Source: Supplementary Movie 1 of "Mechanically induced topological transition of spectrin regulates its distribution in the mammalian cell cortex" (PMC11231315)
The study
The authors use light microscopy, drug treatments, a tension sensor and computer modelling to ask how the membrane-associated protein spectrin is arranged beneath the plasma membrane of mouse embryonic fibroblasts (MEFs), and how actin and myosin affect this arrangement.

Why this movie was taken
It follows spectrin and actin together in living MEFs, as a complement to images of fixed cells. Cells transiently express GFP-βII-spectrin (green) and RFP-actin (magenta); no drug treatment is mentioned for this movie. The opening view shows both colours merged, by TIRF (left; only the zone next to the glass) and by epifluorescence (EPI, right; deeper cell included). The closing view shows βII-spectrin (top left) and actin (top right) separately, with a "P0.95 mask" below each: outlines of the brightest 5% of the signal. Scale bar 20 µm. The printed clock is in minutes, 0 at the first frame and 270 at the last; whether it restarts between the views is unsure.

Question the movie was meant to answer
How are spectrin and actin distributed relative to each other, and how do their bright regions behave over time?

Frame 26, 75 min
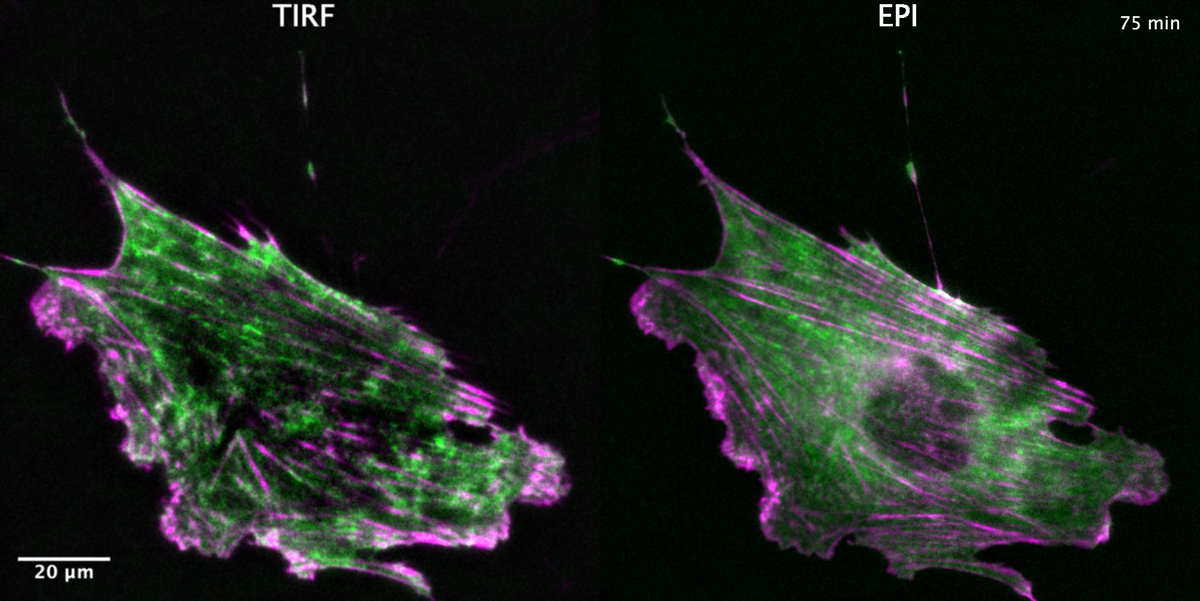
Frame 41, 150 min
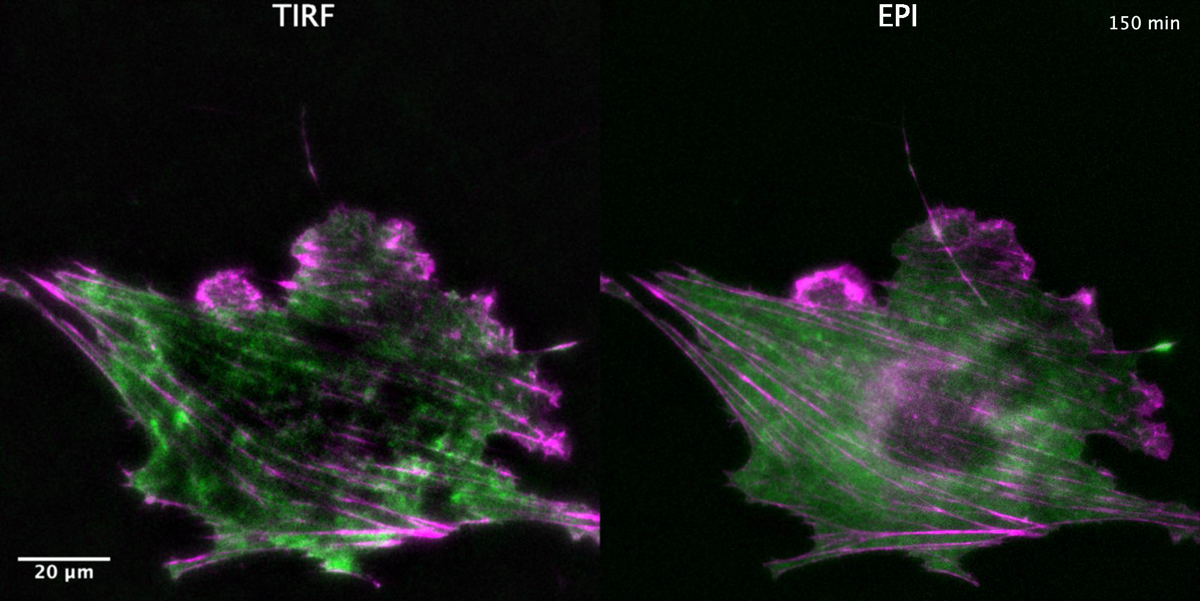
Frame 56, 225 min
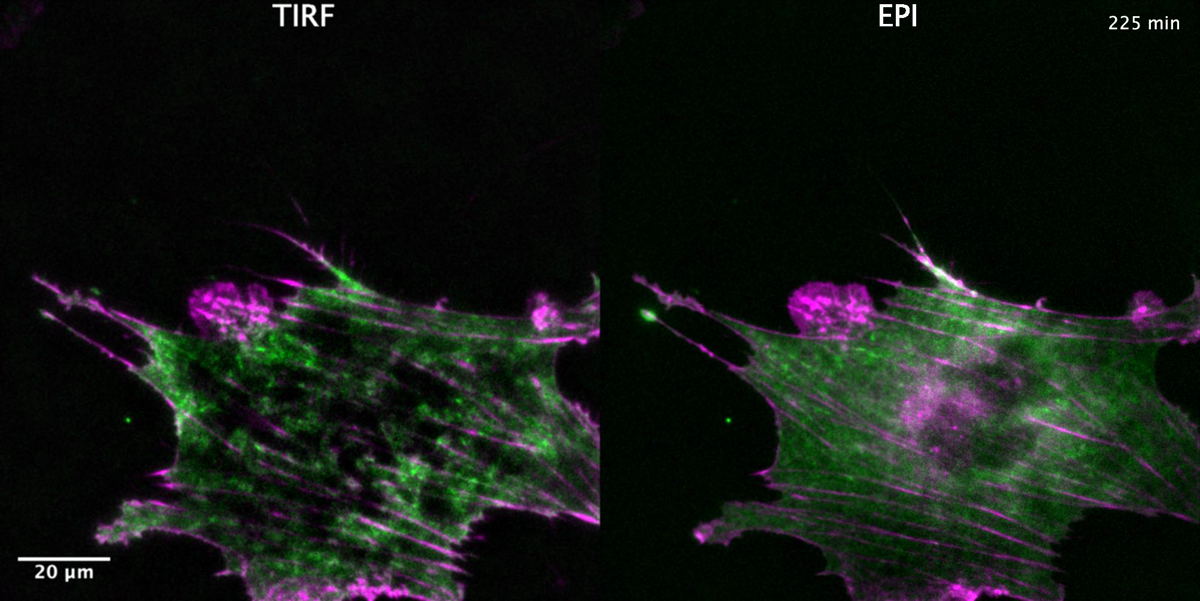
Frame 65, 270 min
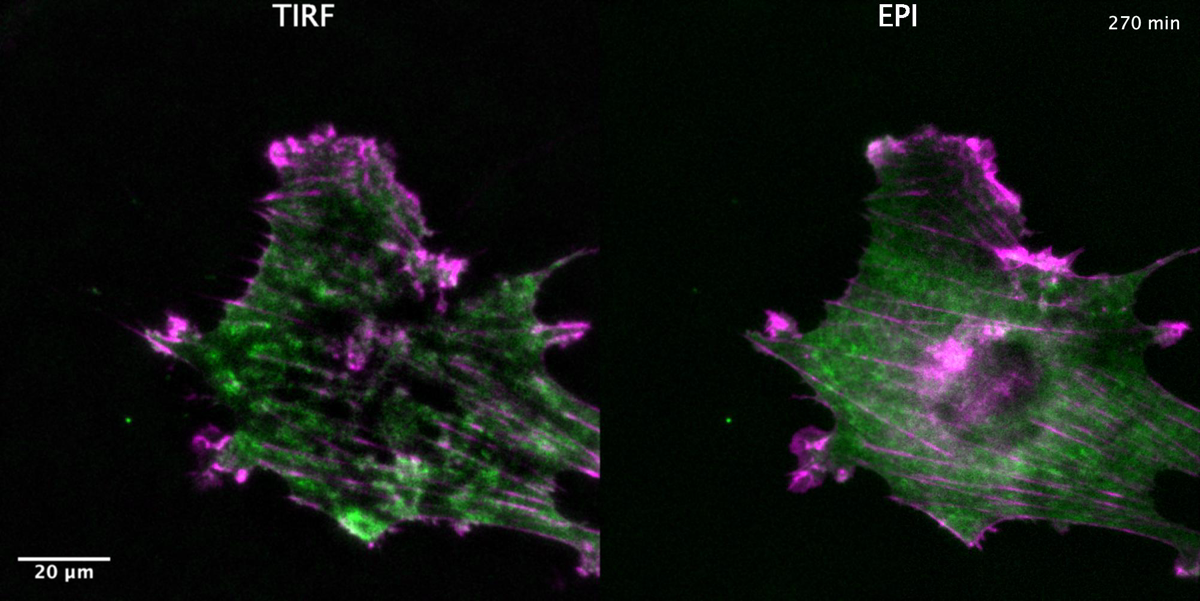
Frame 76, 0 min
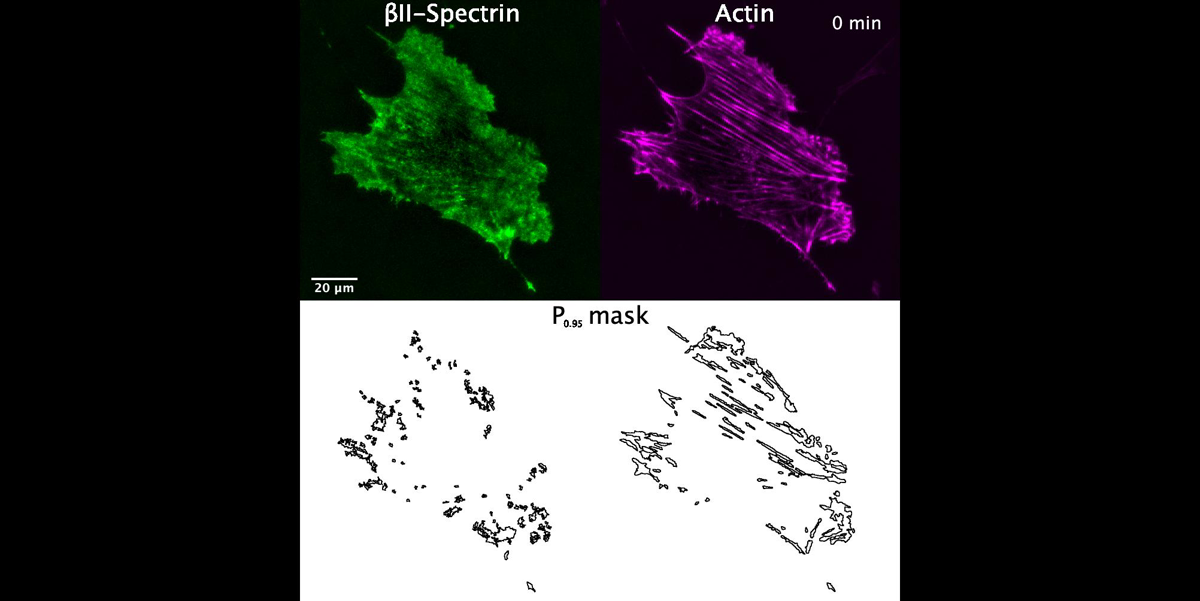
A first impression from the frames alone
Recurring perinuclear actin flares bracket the changes in protrusion side. Seen: round actin clusters flare beside the nucleus at about 115-120 min, at 200 min and again by 265-270 min. The first two fade within about 10 min, and the clearest carry a smaller βII-spectrin rise. The first precedes the opposite-side lamella, which appears at 130-135 min. The second falls during lamella collapse and precedes the new actin lobe at 215-225 min. The movie ends before any sequel to the third could appear. Established: calcium-triggered actin reset, podosome-like structures and ventral actin waves can all produce transient central actin, though a calcium reset usually lasts minutes. Inference: the flares may share a trigger with polarity switching, or may temporarily draw on the actin or Arp2/3 pool. Two or three events in one cell cannot separate this from coincidence.

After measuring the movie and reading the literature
Transient actin patches flicker under a crawling fibroblast
In the one untreated fibroblast filmed, bright patches of actin repeatedly flash and fade within minutes on the underside near the nucleus, in about eight episodes that come too often to mark when the cell changes its protruding side.

What is missing comes first: one untreated cell, five-minute sampling, and no Arp2/3, integrin, calcium or membrane marker. Cause and identity are therefore inference.

Beneath this spread fibroblast, non-filamentous actin patches flash on and off. The reader's three flares are visible at frames 34-36, 51-52 and 64-65, in TIRF and EPI. More than 12 µm from the edge, flaring area reaches 95, 190 and 143 µm² at these times, against 0-8 µm² from 10 to 105 min. An absolute threshold keeps the main peaks, so bleaching does not make them. The last flare is weaker evidence: at 270 min as much interior area falls as rises, so it rests on the pictures.

The count of three fails. The detector finds eight episodes from 110 to 270 min, one marginal. Individual patches are brief: in 20 patches actin is up by 0.98 of the cell mean in one frame and near zero five minutes either side. In two of eight episodes a central patch is ring-like in the next frame, which fits outward spread without proving it.

Frequency undoes the proposed link to the protruding side. After 95 min, 89% of time points already have a flare in the preceding 25 min. Undetrended scans did suggest a 10-15 min lead (direction change r=0.34, p=0.02; area gain r=0.28, p=0.00; ten lags each). For direction change nothing remains after detrending and lag correction (p=0.43); area gain was not re-tested. The link is unsupported, not disproved.

The actin rise is not just the membrane nearing the glass: EPI actin rises 0.73, EPI spectrin 0.09. TIRF βII-spectrin rises 0.22, in 17 of 20 patches. But several flares do not exceed shifted patches, and fine-scale colocalisation does not consistently increase. Recruitment is undecided.

Spontaneous ventral F-actin waves explain this best. Case and Waterman, the nearest paper opened, describe minutes-long spots and wavefronts, infrequently in primary MEFs. The earlier spectrin paper reports actin nodes moving with, but not colocalising with, spectrin. Podosome rosettes and a calcium reset fit less well. What is left as new is the weak spectrin rise.

Fig. 3 shows this cell at time points that miss the main flares; the passages read do not discuss them. Figs. 2 and 5-7 and the supplementary figure images were not opened. Movie 2's two drug-treated cells show almost none but are not untreated controls.

Overall: a real, uncommented example of known behaviour, seen in one cell, with the polarity reading unsupported.

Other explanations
1. Shared trigger with, or actin draw from, polarity switching. For: the undetrended lags above; large direction changes at about 130-140 and 160-200 min do lie among flares. Against: p=0.43 after detrending and lag correction; flares are too frequent. No test of pool depletion was possible. About 10%.
2. Podosome-like rosettes. For: ring of puncta at frame 35. Against: most patches gone by the next frame; no stable cores resolved. βII-spectrin was not associated with Src-MEF invadosomes (PMC4382279), though the rise here is weak. About 10%.
3. Focus or approach to the glass as cause of the actin flare. Against: EPI actin rises +0.73 with TIRF actin +0.98, EPI spectrin only +0.09. About 3%; remains open for the spectrin rise.
4. Calcium actin reset (PMC5140269, abstract only). Against: scattered local patches, with stress fibres persisting around them; no calcium signal to test. About 2%.
5. Endosomal or mitochondrial actin clouds: not tested; possible for part of the EPI signal.

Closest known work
PMC3206032 (opened), the nearest: ventral F-actin waves in U2OS, B16-F10 and, infrequently, primary MEFs; same ventral site, minutes-long spots and wavefronts. No mention of spectrin in the passages read. Left as new: only the weak simultaneous βII-spectrin rise.
PMC7547731 (opened; GFP-βII-spectrin/RFP-actin MEFs): actin nodes in spreading cells, spectrin moving with them without colocalising. Here the cell is already spread and patches are transient. It cites Masters, Sheetz & Gauthier 2016 on F-actin waves; that paper was not found or opened.
PMC4382279 (opened): αII, βI and βIII spectrin in Src-MEF invadosomes, βII not associated.
PMC4370635 (abstract only): ventral F-actin rosettes expanding as waves in breast cancer cells.
PMC5140269 (abstract only): calcium-mediated actin reset.

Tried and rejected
Edge coupling: undetrended leads at 10-15 min; direction change lost after detrending, deeper mask and max-statistic; area gain not re-tested. Bleaching artefact: rejected for the main flares. Pure TIRF approach for actin: rejected by the EPI rise. Detector symmetry: negative area rivals positive area at 270 min, so that flare is judged by eye. Spectrin delay: none at 5 min sampling. Fine actin-spectrin correlation in flares 0.42-0.61 against 0.37-0.60 in the same patch 15 min earlier and 0.35-0.54 later: no consistent gain. Checks failed and were redone (24, 39). Positive control for Movie 2: the main movie downsampled to its scale keeps its peaks.

